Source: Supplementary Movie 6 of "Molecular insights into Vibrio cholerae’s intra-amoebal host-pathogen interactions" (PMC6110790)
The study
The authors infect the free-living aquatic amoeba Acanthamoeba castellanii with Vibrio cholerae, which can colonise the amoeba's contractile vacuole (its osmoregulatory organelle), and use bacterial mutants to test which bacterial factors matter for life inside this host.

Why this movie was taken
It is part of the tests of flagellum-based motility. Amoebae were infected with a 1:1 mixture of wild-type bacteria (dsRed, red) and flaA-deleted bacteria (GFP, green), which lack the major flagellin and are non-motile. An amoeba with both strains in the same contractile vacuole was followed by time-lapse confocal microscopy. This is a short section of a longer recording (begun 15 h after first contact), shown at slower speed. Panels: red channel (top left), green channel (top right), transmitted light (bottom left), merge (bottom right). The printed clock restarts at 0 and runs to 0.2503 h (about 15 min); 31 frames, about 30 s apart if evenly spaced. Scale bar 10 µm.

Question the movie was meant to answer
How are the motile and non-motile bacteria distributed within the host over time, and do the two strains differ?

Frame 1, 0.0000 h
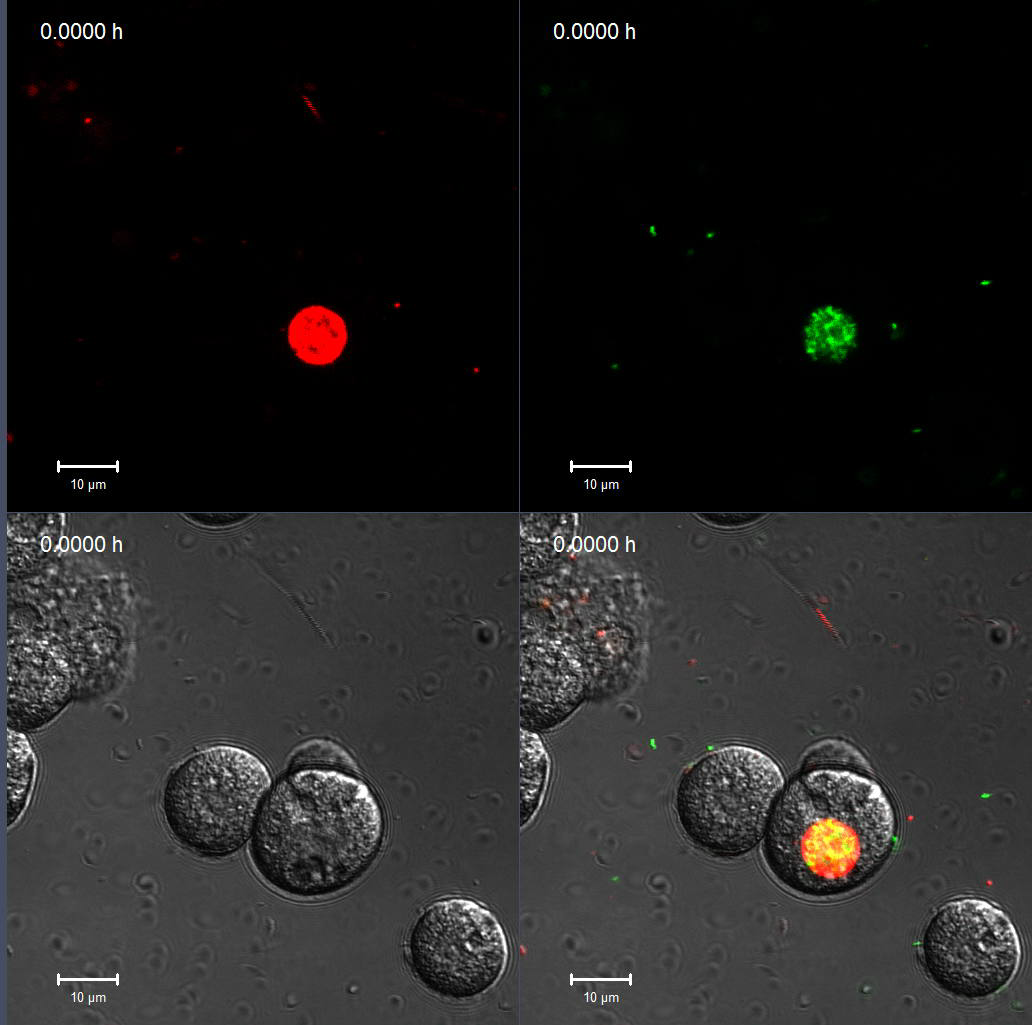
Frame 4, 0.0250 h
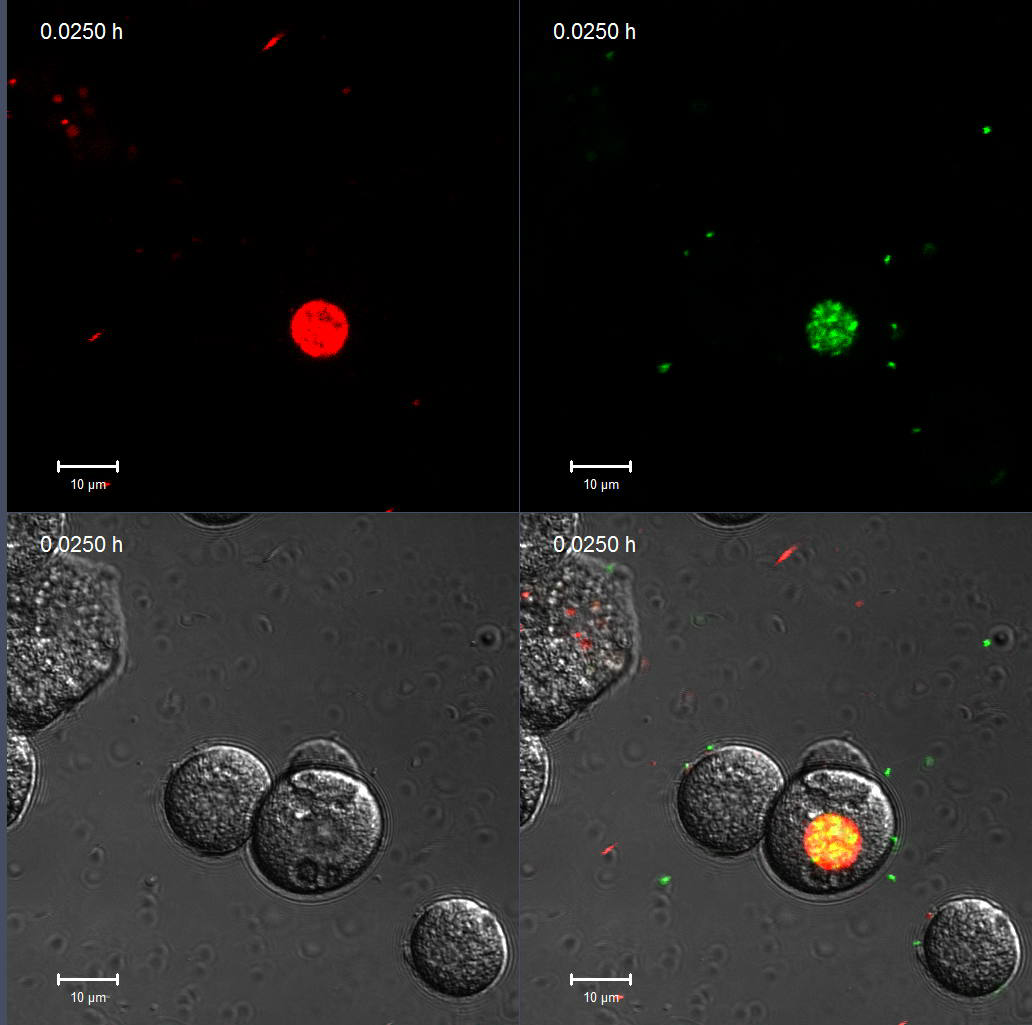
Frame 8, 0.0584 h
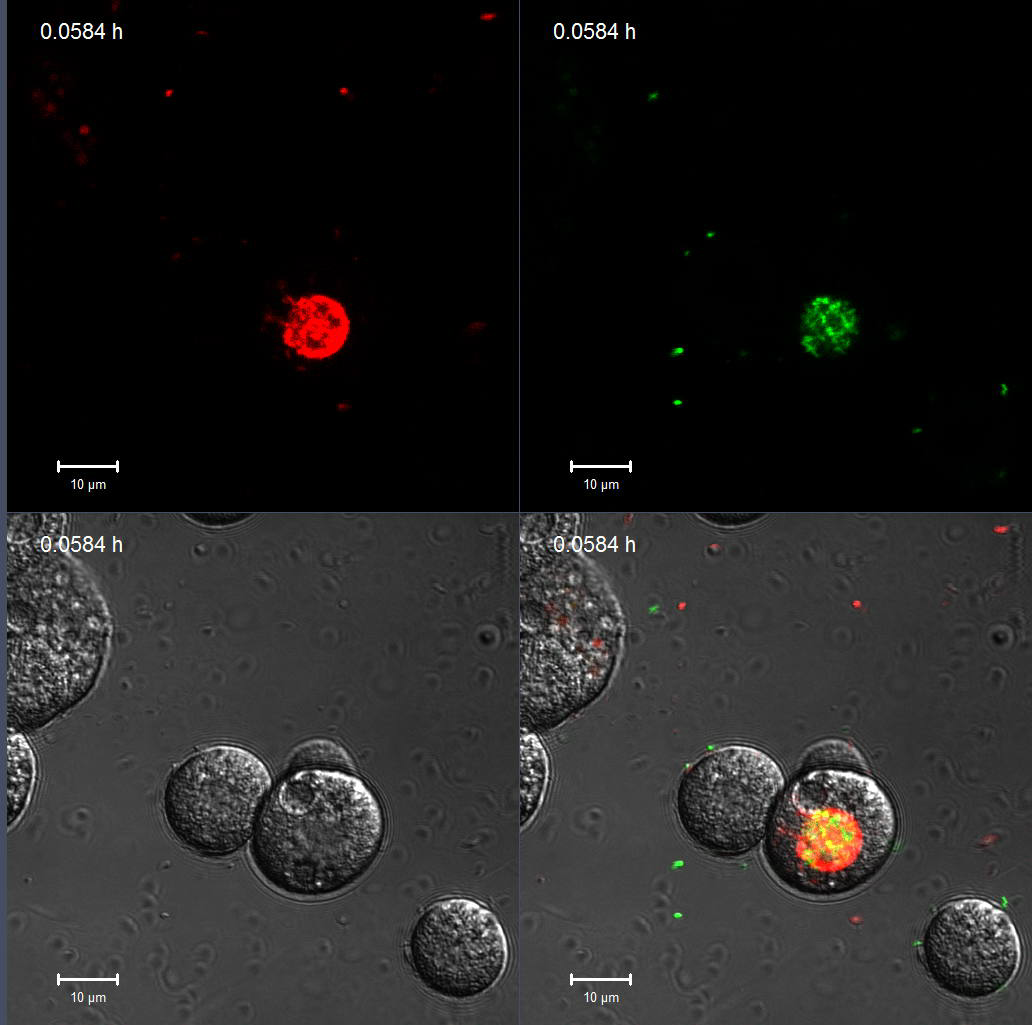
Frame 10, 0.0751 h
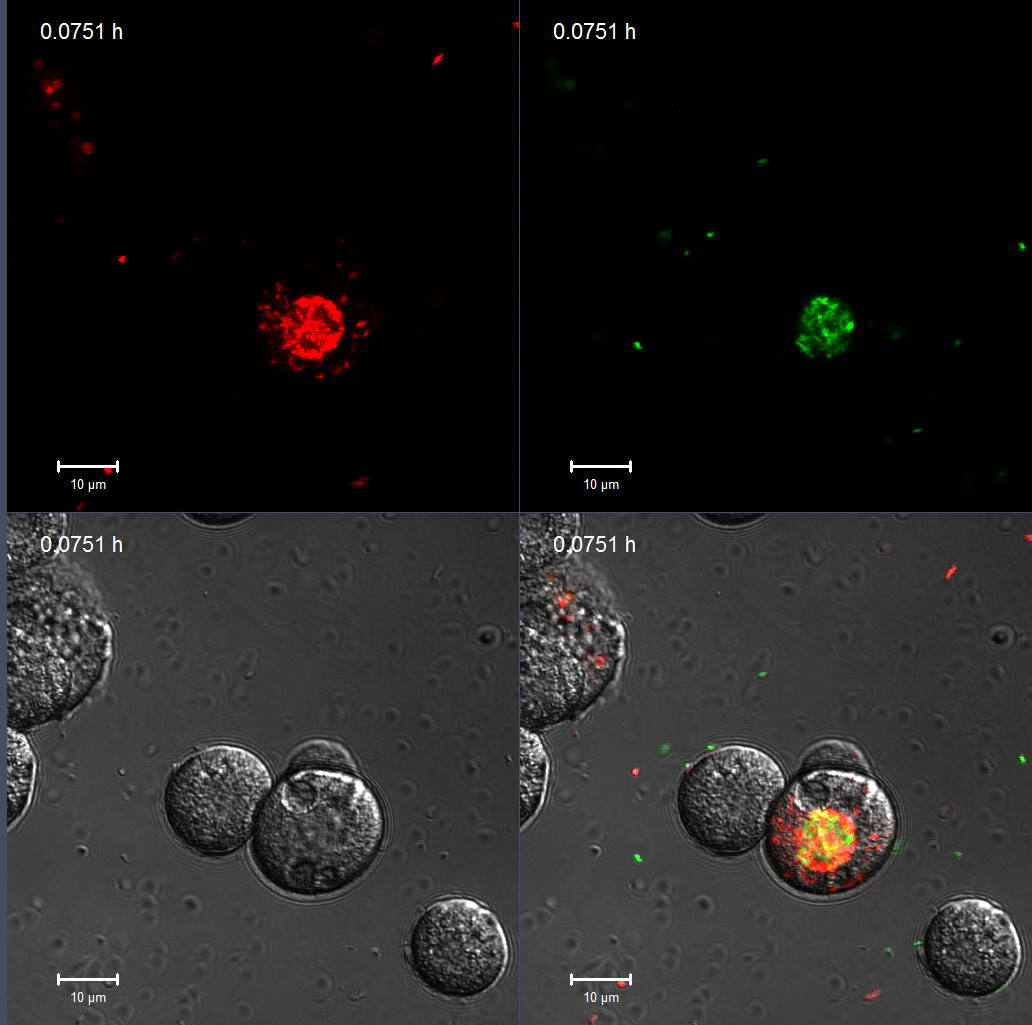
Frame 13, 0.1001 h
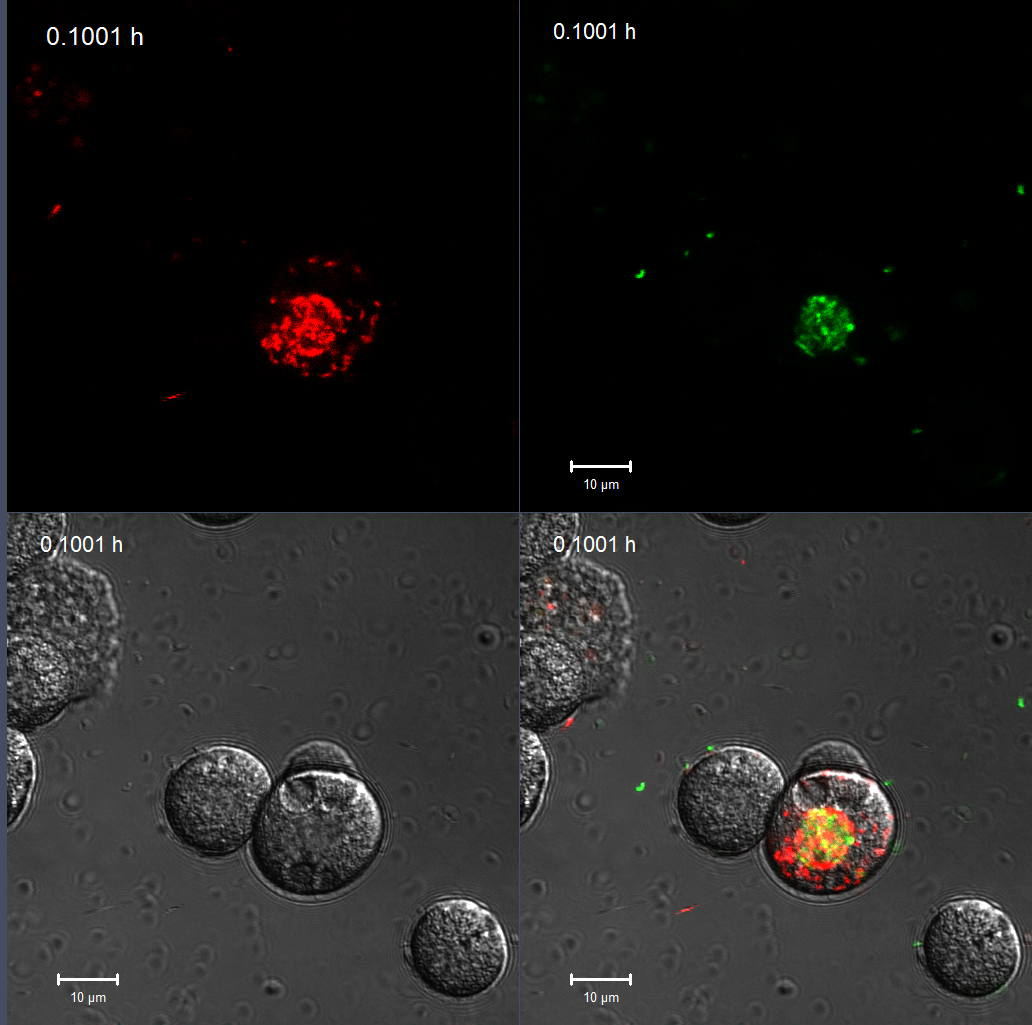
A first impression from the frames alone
Abrupt local breach of the bacterial vacuole into the cytoplasm, preceded by slight swelling and dimming of both strains. Seen: the mixed colony is a sharp sphere through frame 7, where it widens from about 9.7 to 10.2 µm and both reporters dim. One interval later (about 30 s) one side is ragged and dsRed cells lie outside it but inside the host outline, while the opposite edge is still smooth. Established: a contractile vacuole takes up water and normally discharges outward through the plasma membrane. Inference: the colonised vacuole may keep its water uptake but fail to expel, so it tears inward under osmotic load, with bacterial pressure or membrane-damaging factors as alternatives. The swelling rests on one frame and could be a focus change.

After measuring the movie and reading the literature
Bacteria-filled vacuole swells just before bursting inward
In the one encysted amoeba filmed, the ball of cholera bacteria filling the water-pumping vacuole widened by about 4 to 8% in 30 seconds, and within the next 30 seconds it opened on one side and let bacteria into the cell.

First, what this movie cannot tell us: why the vacuole burst. There is no membrane marker, no depth, no osmotic change, and only one rupture in one cell.

When Vibrio cholerae has filled the contractile vacuole of an encysted Acanthamoeba, the vacuole eventually ruptures. The movie was published to show this and the retention of non-motile bacteria. I asked whether anything visible comes just before.

In this cell, 1 of 1 rupture, it does. Through frame 6 the colony is a steady sphere. In frame 7 its outline is 4% (green) to 6% (red) wider. The texture inside magnifies too: by about 1.075 on both axes in green and 1.084 in red, or 1.05 to 1.10 with other fit radii. Green is the firmer channel, since earlier green steps stay within 0.958 to 1.022, whereas red strays to 0.900. Green core brightness falls to 0.82. In frame 8 red cells lie outside only to the west, southwest and northwest; the eastern edge holds through frame 9.

Is it a focus artefact? Stationary bacteria elsewhere keep their brightness and size across the step, so the stage and laser are stable. Against that, one bacterium beside this same host blurs at exactly frame 7, and the attached neighbour is about 6% less sharp in frames 7 to 9. A shift within this cell is thus not excluded, although it should alter the texture rather than magnify it. I put real swelling at 0.75.

The cause is open. The paper already suggests matrix osmotic pressure, or blocked contraction with continued water influx; Yan et al. also suggested the first. Swelling followed by inward opening fits both. Three measurements count against simple overfilling. The same colony appeared larger, about 10.6 µm, hours earlier without bursting (one optical plane). Steps of 5 to 7% occurred in Movie 5 without rupture, though saturation prevents checking whether they were real. And the colony does not shrink after opening, while it dims further than dilution explains. A compressed gel relaxing as its membrane fails would also fit, but is untested.

There is no independent repeat: Movies 5 and 7 show the same cell, and Movies 2 and 3 last 19 s. Fig. 6c shows stills only, and the Fig. 7 model shows rupture without swelling. The 2016 paper on this rupture could not be read.

Verdict: the sudden local breach is confirmed and is in the source paper. The swelling before it is probably real, appears unreported, and rests on one event. The failed-discharge explanation is possible but not shown.

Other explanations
1. Change of optical section within this cell (0.2). For: a bacterium beside the same host defocuses at frame 7; one interval only; similar diameter steps without rupture in Movie 5. Against: stage focus is stable and a new section should change the texture, whereas correlation is 0.95-0.98 after scaling. Not excluded without z-stacks.

2. Membrane already open out of plane in frame 7, colony relaxing (0.3). For: no shrinkage after the breach, continued dimming. Against: round rim and no escaped cells in this plane.

3. Membrane weakened by secreted factors (0.2 as main cause). Not tested here; the paper reports no obvious hlyA effect on leaving the vacuole. Does not by itself predict swelling.

4. Pushing by motile cells (under 0.1). Red texture nearly static in steps 2-3 and 5-6.

5. Bleaching or laser change (under 0.03). Stationary bacteria keep their brightness.

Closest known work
NEAREST, opened: PMC6110790 (source). Same event and same osmotic hypotheses. Left as new: the measured swelling in the last 30 s interval and the one-sided opening, in 1 cell.

PMC5569112, Yan et al. 2017 (opened, word search): matrix swelling widens V. cholerae biofilms by 16% at 4 °C and is proposed to explain vacuole escape; no vacuole imaging in the passages read.

PMC5824807 (opened, word search): Plasmodium berghei gametocytes, host red cell swells, then the vacuole membrane ruptures 66 or 375 s later in two timed events. Same order; different compartment swells.

PMC8857207 (opened, word search): no match.

Search abstracts only: PMC11731718 (malaria vacuole rounds before rupture), PMC7262877 (large, slow contractile vacuoles in Dictyostelium mutants), PMC7416114 (membrane change before vacuole breakage).

Van der Henst et al. 2016, the earlier rupture paper, was not found or readable; it may show the same swelling.

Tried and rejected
My earlier statement that the neighbours do not change at frame 7 was too strong: sharpness of the attached cell drops about 6%, though stationary bacteria show stable focus. Movie 5 texture registration failed because the display is saturated (scales 0.52-1.19), so its slow rise from about 8.35 to 9.57 µm and its other steps cannot be checked. First octant map biased, redone. Circle fits are unreliable from about frame 9. Host swelling is below detection (rim +0.23 px at frame 7, scatter up to 0.54 px). Red intensity is clipped and was not used for dilution. A guessed identifier for the 2016 paper was not in the collection.

